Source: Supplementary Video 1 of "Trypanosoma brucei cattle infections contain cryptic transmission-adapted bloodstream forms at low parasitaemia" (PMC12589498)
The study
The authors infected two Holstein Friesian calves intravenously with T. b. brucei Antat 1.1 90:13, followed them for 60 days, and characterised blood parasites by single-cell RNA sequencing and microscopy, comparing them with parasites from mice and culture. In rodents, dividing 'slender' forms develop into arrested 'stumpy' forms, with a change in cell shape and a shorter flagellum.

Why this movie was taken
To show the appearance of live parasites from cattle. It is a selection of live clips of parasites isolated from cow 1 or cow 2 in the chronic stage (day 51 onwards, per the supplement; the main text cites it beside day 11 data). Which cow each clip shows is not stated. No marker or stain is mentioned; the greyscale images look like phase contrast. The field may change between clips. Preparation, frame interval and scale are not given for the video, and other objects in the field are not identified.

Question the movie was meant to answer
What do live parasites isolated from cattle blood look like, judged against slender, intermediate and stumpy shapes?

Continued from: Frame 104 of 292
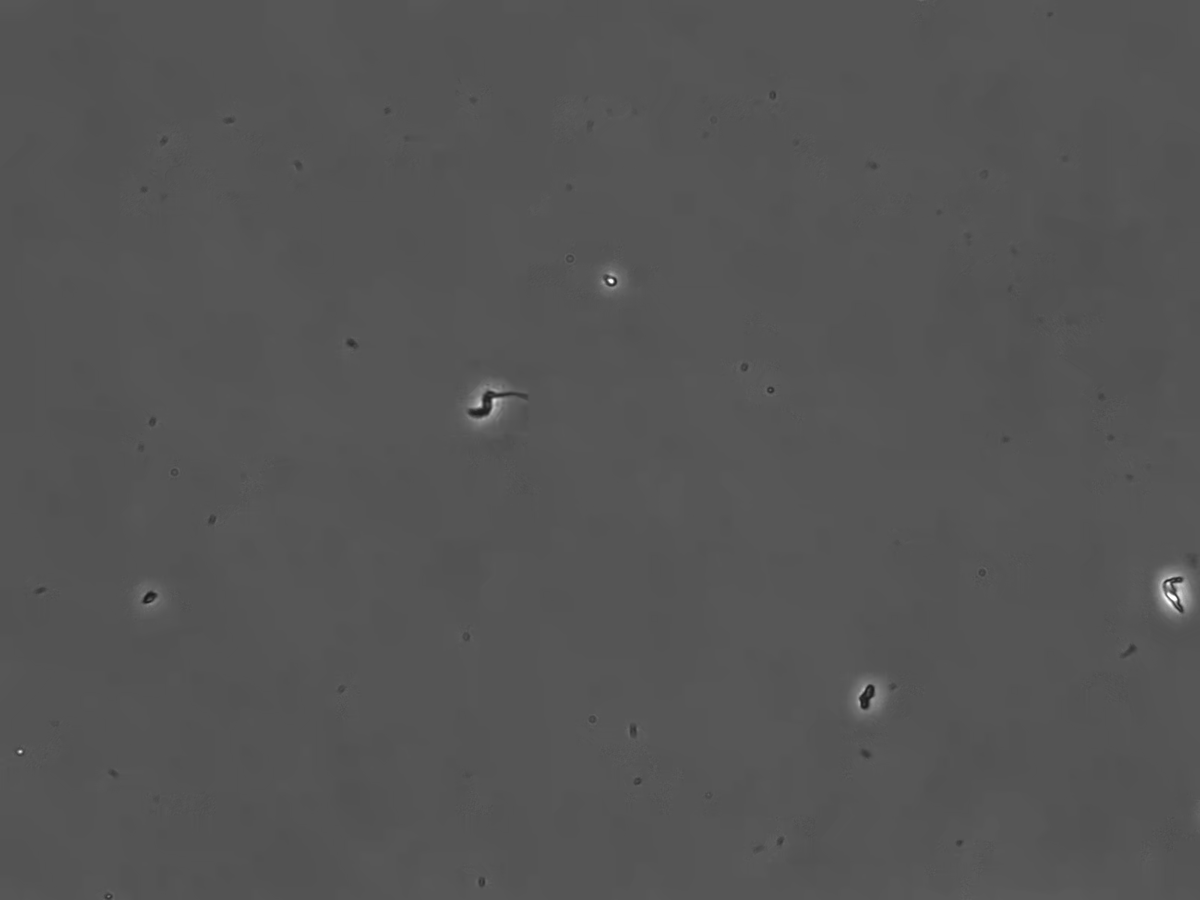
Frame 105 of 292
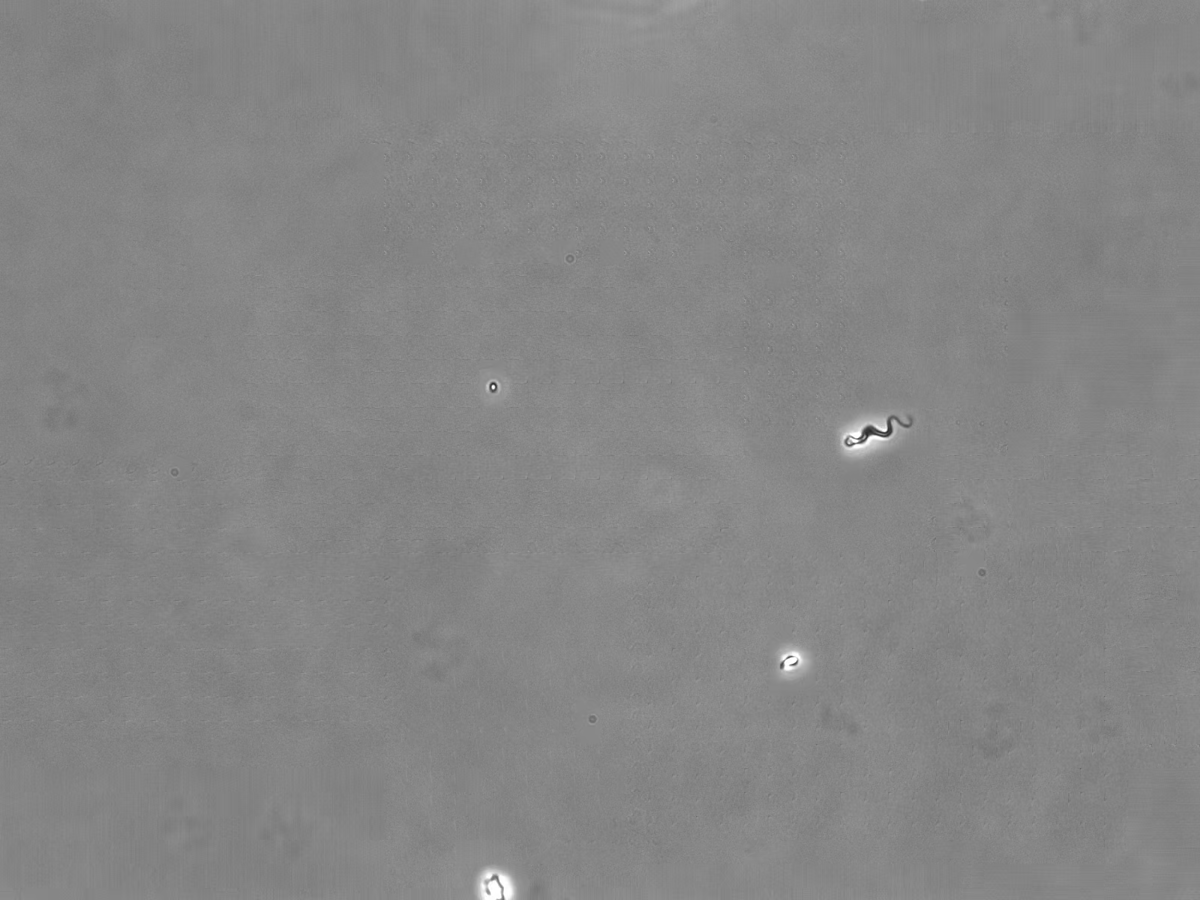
Another parasite appears in a new clip, possibly from the other cow, so its posture does not continue the last cell's beating. Its flagellum has probably thrown the attached body into a train of bends, caught here as more than one full wave. The bends become narrower toward a thin, curling end, probably the anterior with its free flagellum. Several bends along one body point to a flexible, elongated cell, the most slender-looking posture so far and a poor fit for stumpy. A long cell could also be preparing to divide, but no second flagellum or furrow is evident.

The thick, probably posterior end shows a pale centre with a dark outline. The earlier transient bright spots make tilt out of focus the likeliest reading, though a vacuole or a small fold is possible; it should come and go with beating if it is optical.

The small curled body and the irregular one at the field edge could be distorted blood cells or folded trypanosomes; only movement would help separate these.

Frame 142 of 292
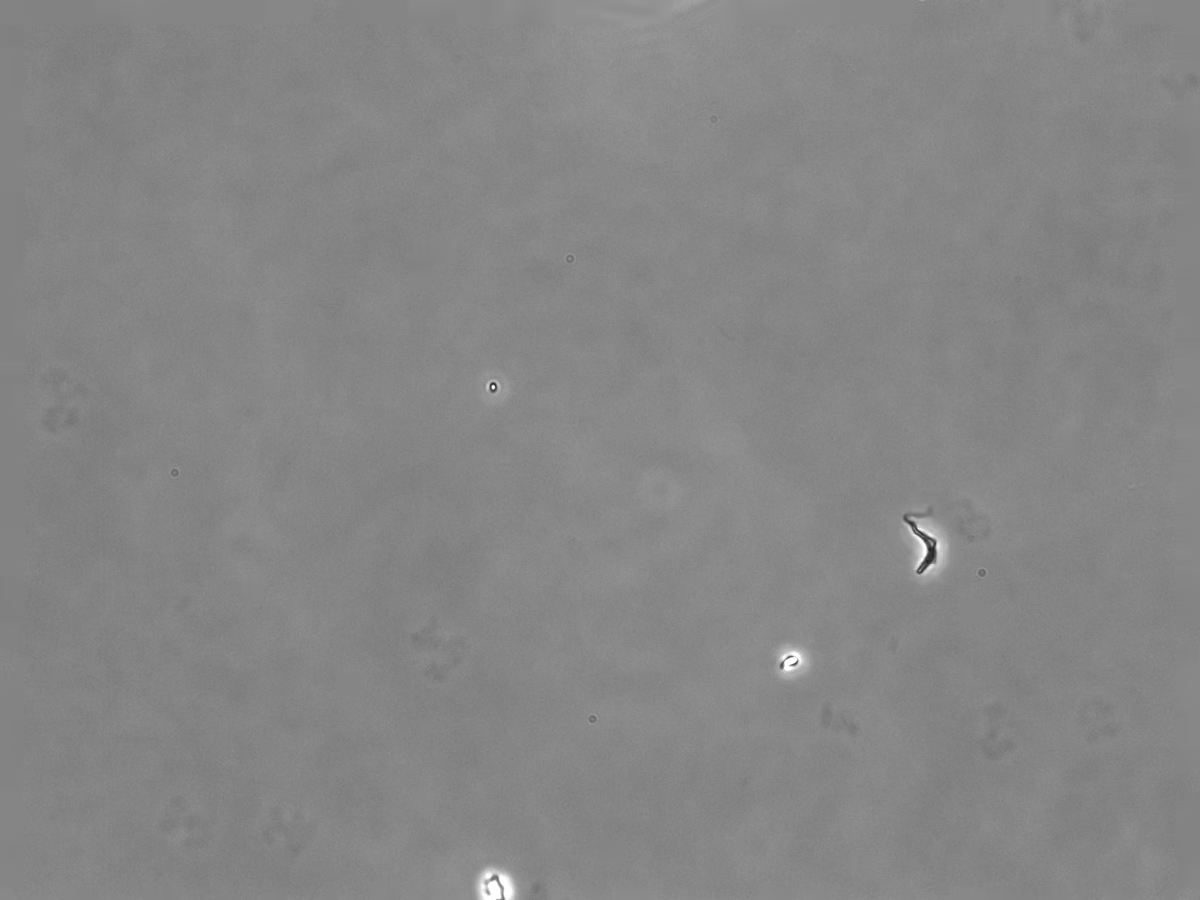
This parasite is alive, and flagellar beating keeps remodelling its body: the wave train gathers into a V, then S-bends, an arch, more S-bends, a near-straight posture and a bent one. It also moves a little over one body length, but at first partly sideways and later thick end first, with the thin, probably anterior end trailing. Trypanosomes can back up using base-to-tip waves, but this steady displacement through such different postures suggests drift contributes; wave direction is not resolved. The neighbouring bodies stay put, though they may be stuck to glass.

A pale, thin, whip-like stretch stays distinct from the darker body in most postures, probably free flagellum plus some narrow anterior, which argues against stumpy. The arched cell looks much stouter, so calling it the most slender-looking gave one posture too much weight; intermediate remains open.

The pale centre at the thick end disappears and partly returns, favouring optics. The curled body and the edge body never change shape, giving no sign of live, beating trypanosomes.

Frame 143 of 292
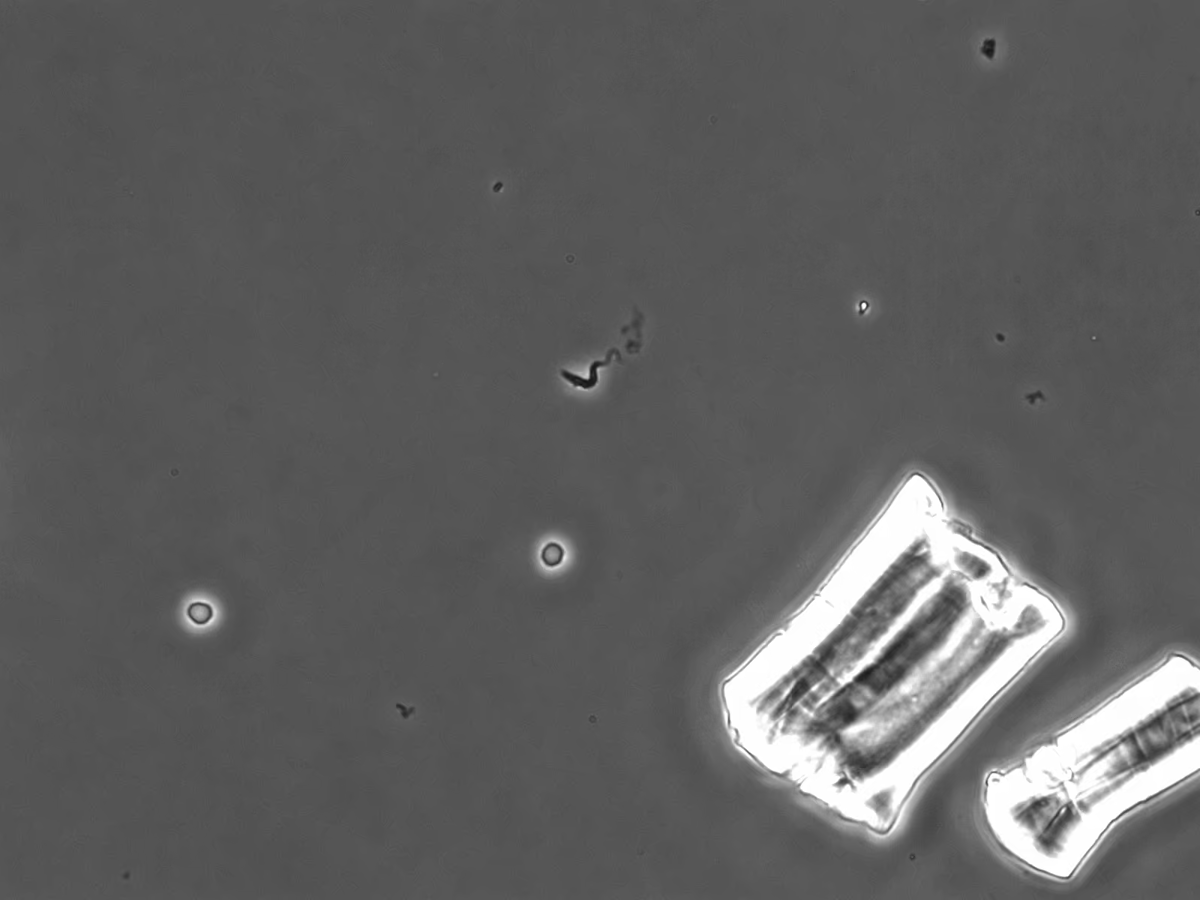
Another trypanosome appears in a new clip, possibly from the other cow, so nothing here continues the previous cell's movement. Its flagellum has probably bent the attached body into waves: a stout, dark, probably posterior end turns sharply into a narrowing anterior, which ends in a thin, wavy stretch that is probably free flagellum. That long, thin end argues against stumpy, although the stout rear keeps intermediate as open as slender. Faint, beaded material lies just beyond the tip. It could be debris, or flagellum tilted out of focus; only the flagellum should move with the beat.

The large, refractile blocks with lengthwise striations dwarf the parasite and are not parasites. They may be fragments of anion-exchange cellulose, often used to purify trypanosomes because it retains the more negatively charged blood cells while coated parasites pass through; crystals or other fibres are possible. Such purification would fit the scarcity of blood cells. The two round bodies are probably residual erythrocytes.

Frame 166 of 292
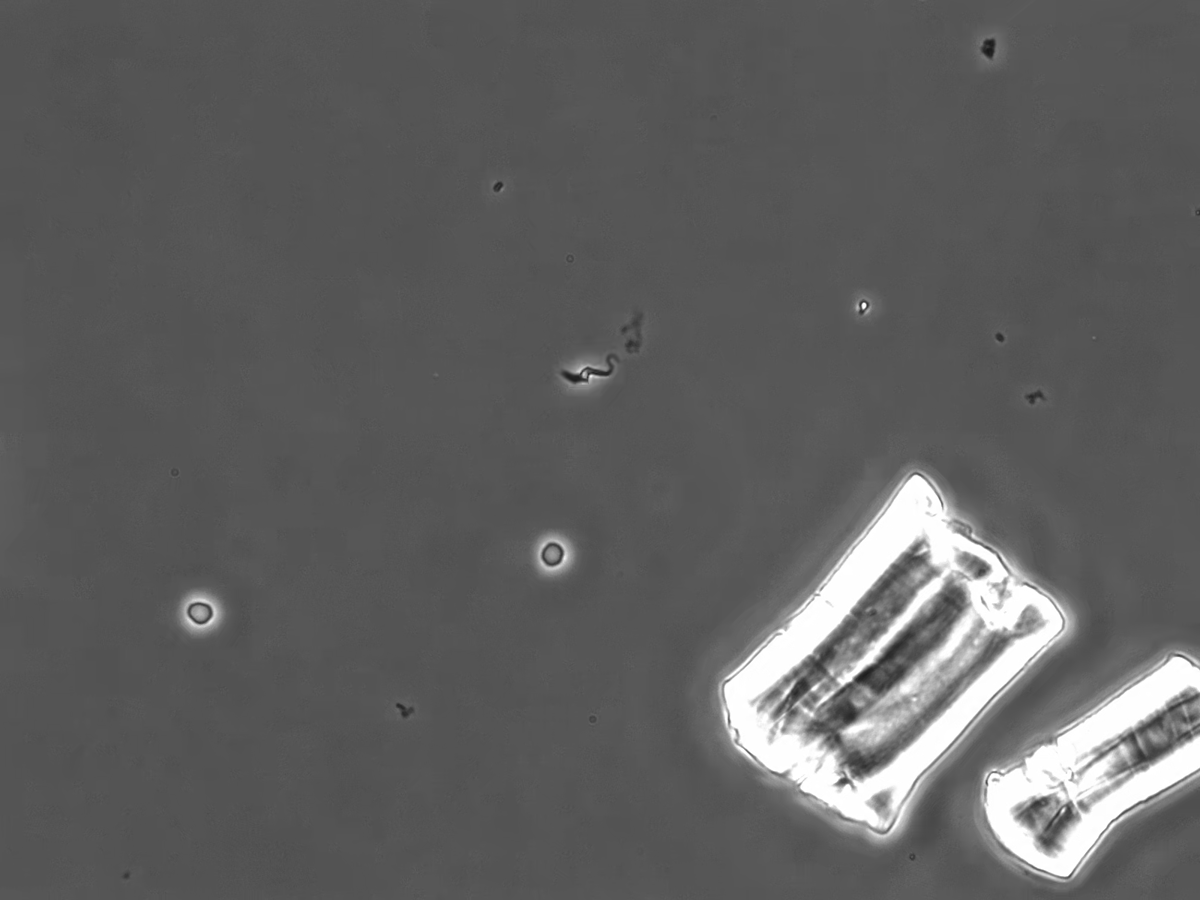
This parasite is alive, and its flagellum keeps working while the cell gains no ground. The bends reshape the middle and the thin, probably anterior end: the body kinks, opens into a smoother arch, kinks again several times and ends sharply kinked at mid-body with its thin tip curled. Similar kinked postures recur, as expected of cyclic beating, although the wave direction cannot be read at this sampling. The thick rear tip keeps its place, and the cell's overall span hardly changes, so it is probably lightly stuck to the glass, like the pivoting parasite earlier.

The beaded material beyond the tip holds its position and shape through all this, so it is debris rather than flagellum. The thin tip never moves far from it and could be snagged there, but the debris shows no tugging.

The pale gap comes and goes at the mid-body kink, which favours a steeply tilted stretch of body over a fixed inclusion. The stout rear persists through every posture while the wavy anterior stays long, so intermediate is at least as plausible as slender.

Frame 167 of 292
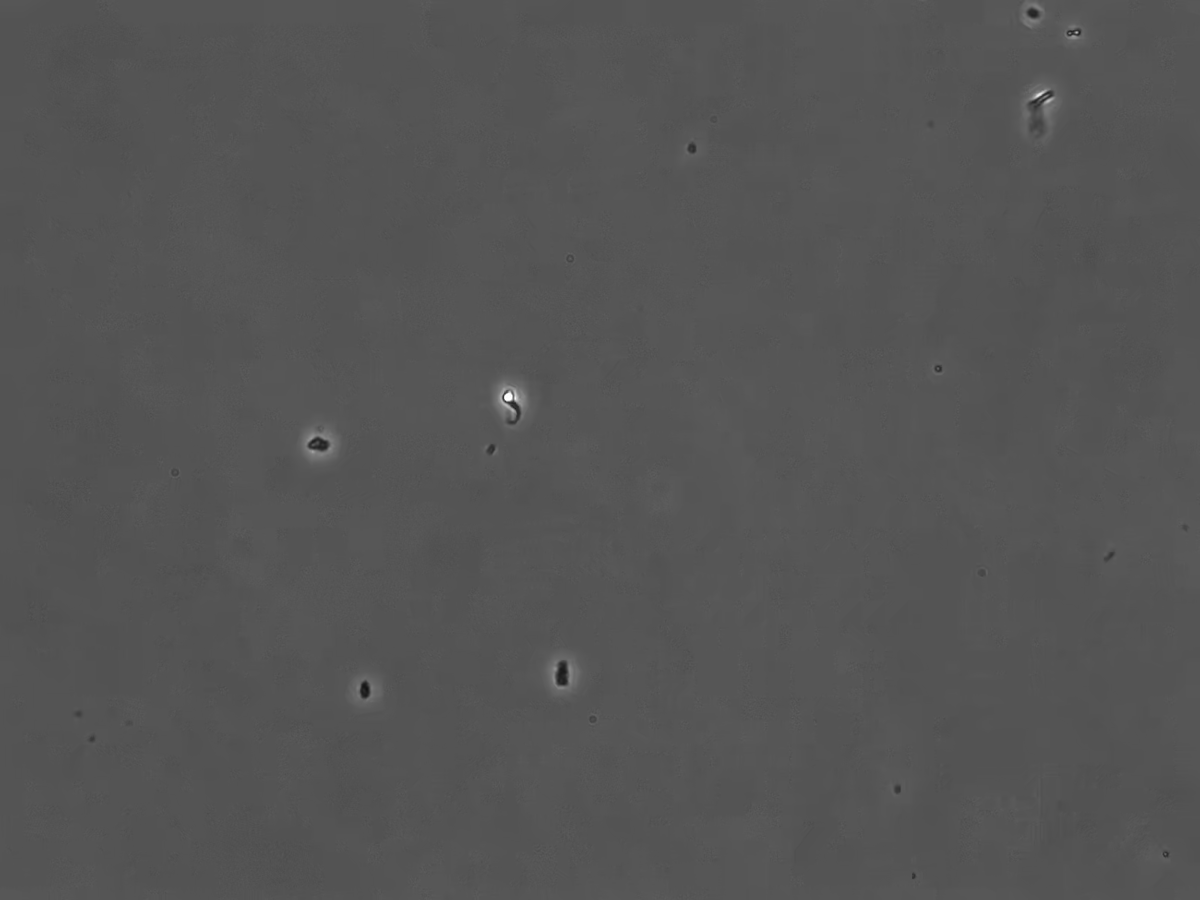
Another parasite appears in a new clip, possibly from the other cow, so its posture does not continue the last cell's beating. This trypanosome is probably coiled by its flagellum: one end closes into a tight ring around a very bright centre, and the other forms a darker, hooked stretch. Earlier bright spots came and went as bodies looped, so the centre is probably optical, either a gap enclosed by the coil or body tilted out of focus. A swollen, vacuolated end or an attached refractile particle would look similar, but should persist as the cell unbends.

I cannot yet tell anterior from posterior, and no free flagellum is clear. The short outline could hide a slender cell or belong to a genuinely stout one, so slender, intermediate and stumpy all stay open until it opens.

The striated blocks are absent, but few recognisable blood cells remain. The compact dark bodies could be distorted blood cells, platelets or debris, and the paired rods near the field edge are unidentified.

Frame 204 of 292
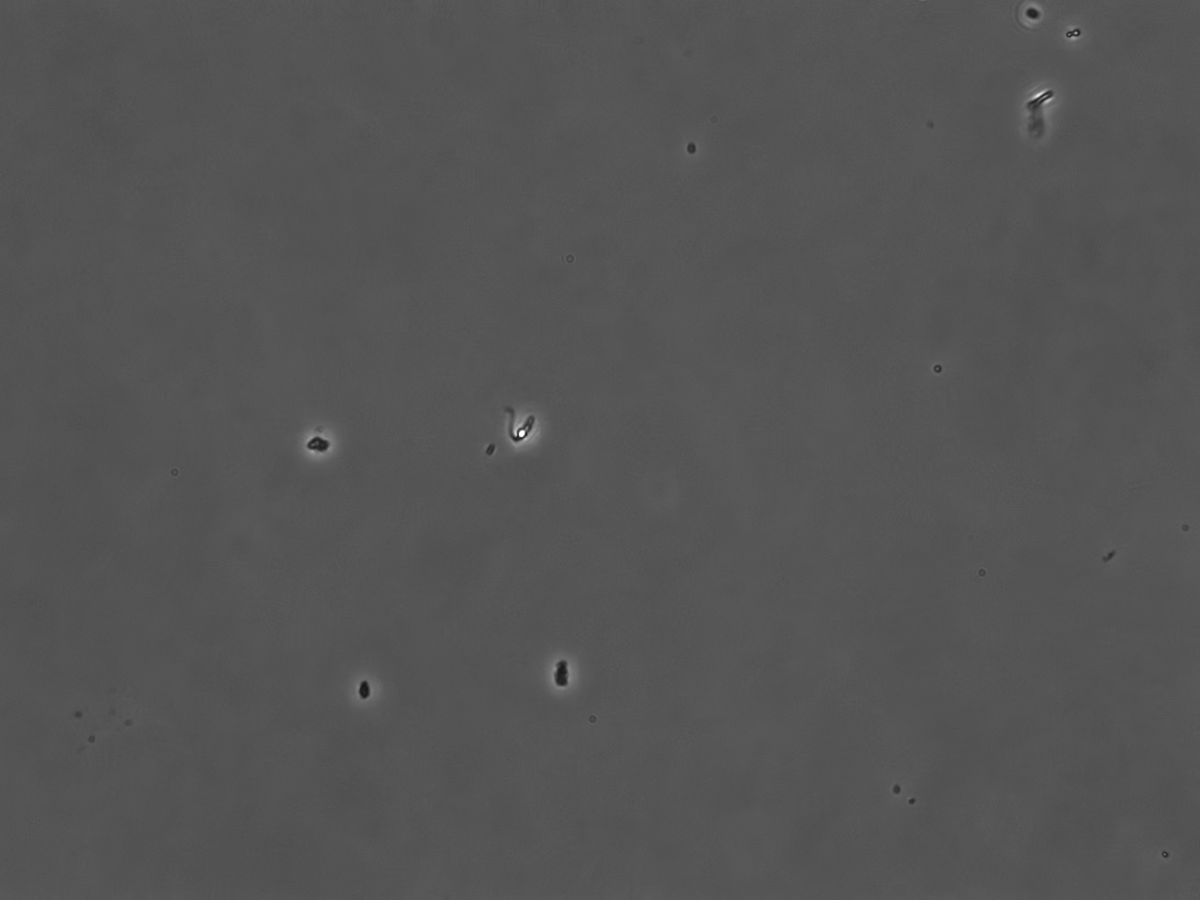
This parasite is alive and tumbling: its beating flagellum bends and turns the whole cell while yielding little net travel. The body opens from its coil, hooks, tightens into S-bends, folds up and ends in a V. The thin, probably anterior end first points one way and finishes on nearly the opposite side of the cell. Both ends move, so no fixed anchor is evident, unlike in the pivoting parasite. A small free particle elsewhere in the field drifts one way and then back, arguing against steady flow as the driver, while the dark particle beside the parasite is back at its starting place, so is probably stuck.

The bright centre is probably optical. It comes and goes every few frames: it shines where the thick half loops, folds or points out of the plane, and disappears when that half lies flat, leaving it uniformly dark. A vacuole or inclusion should not vanish so often, although one hidden by rotation cannot be fully excluded.

The opened cell has a stout rear and a long, thin anterior. This argues against typical stumpy and leaves intermediate and slender open.

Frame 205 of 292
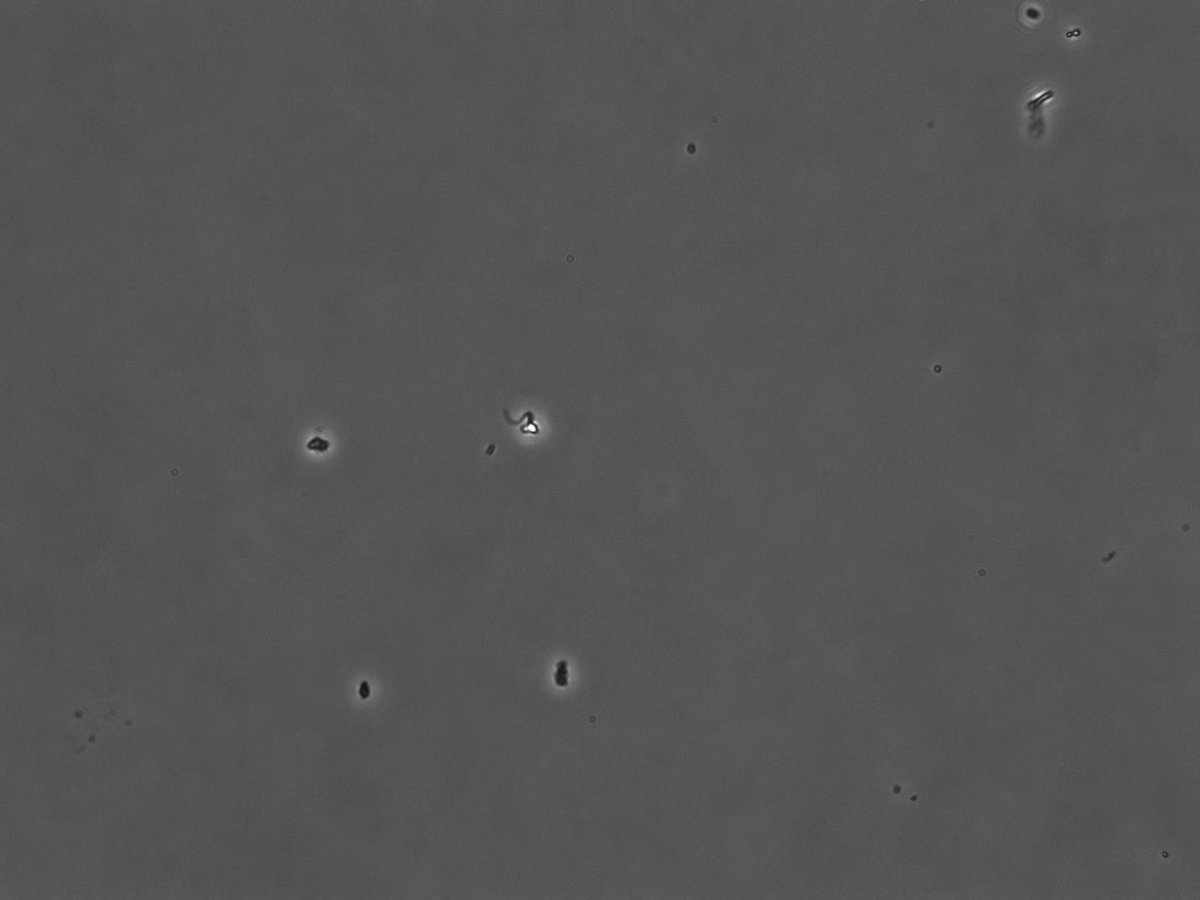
This is still the same parasite, and within a single frame step its flagellum bends it from an open V into a wave through the thin, probably anterior half and a tight fold in the stout half. The thin tip hardly moves while the thick end swings from pointing upward alongside it to tucked beneath the body, and the cell gains almost no ground. The neighbouring bodies hold their places, so the parasite's own beating causes this. So large a change in one step means the cell reshapes faster than the movie samples, so neither wave direction nor beat frequency can be read here.

The bright spot again lies within the bent, overlapping stout half, and its outline changes from a round bead to a lobed patch as the body refolds. This fits light passing around folded or tilted body better than an inclusion of fixed shape.

Folding makes the rear look compact, but the long, wavy anterior remains, so the stage reading does not change.

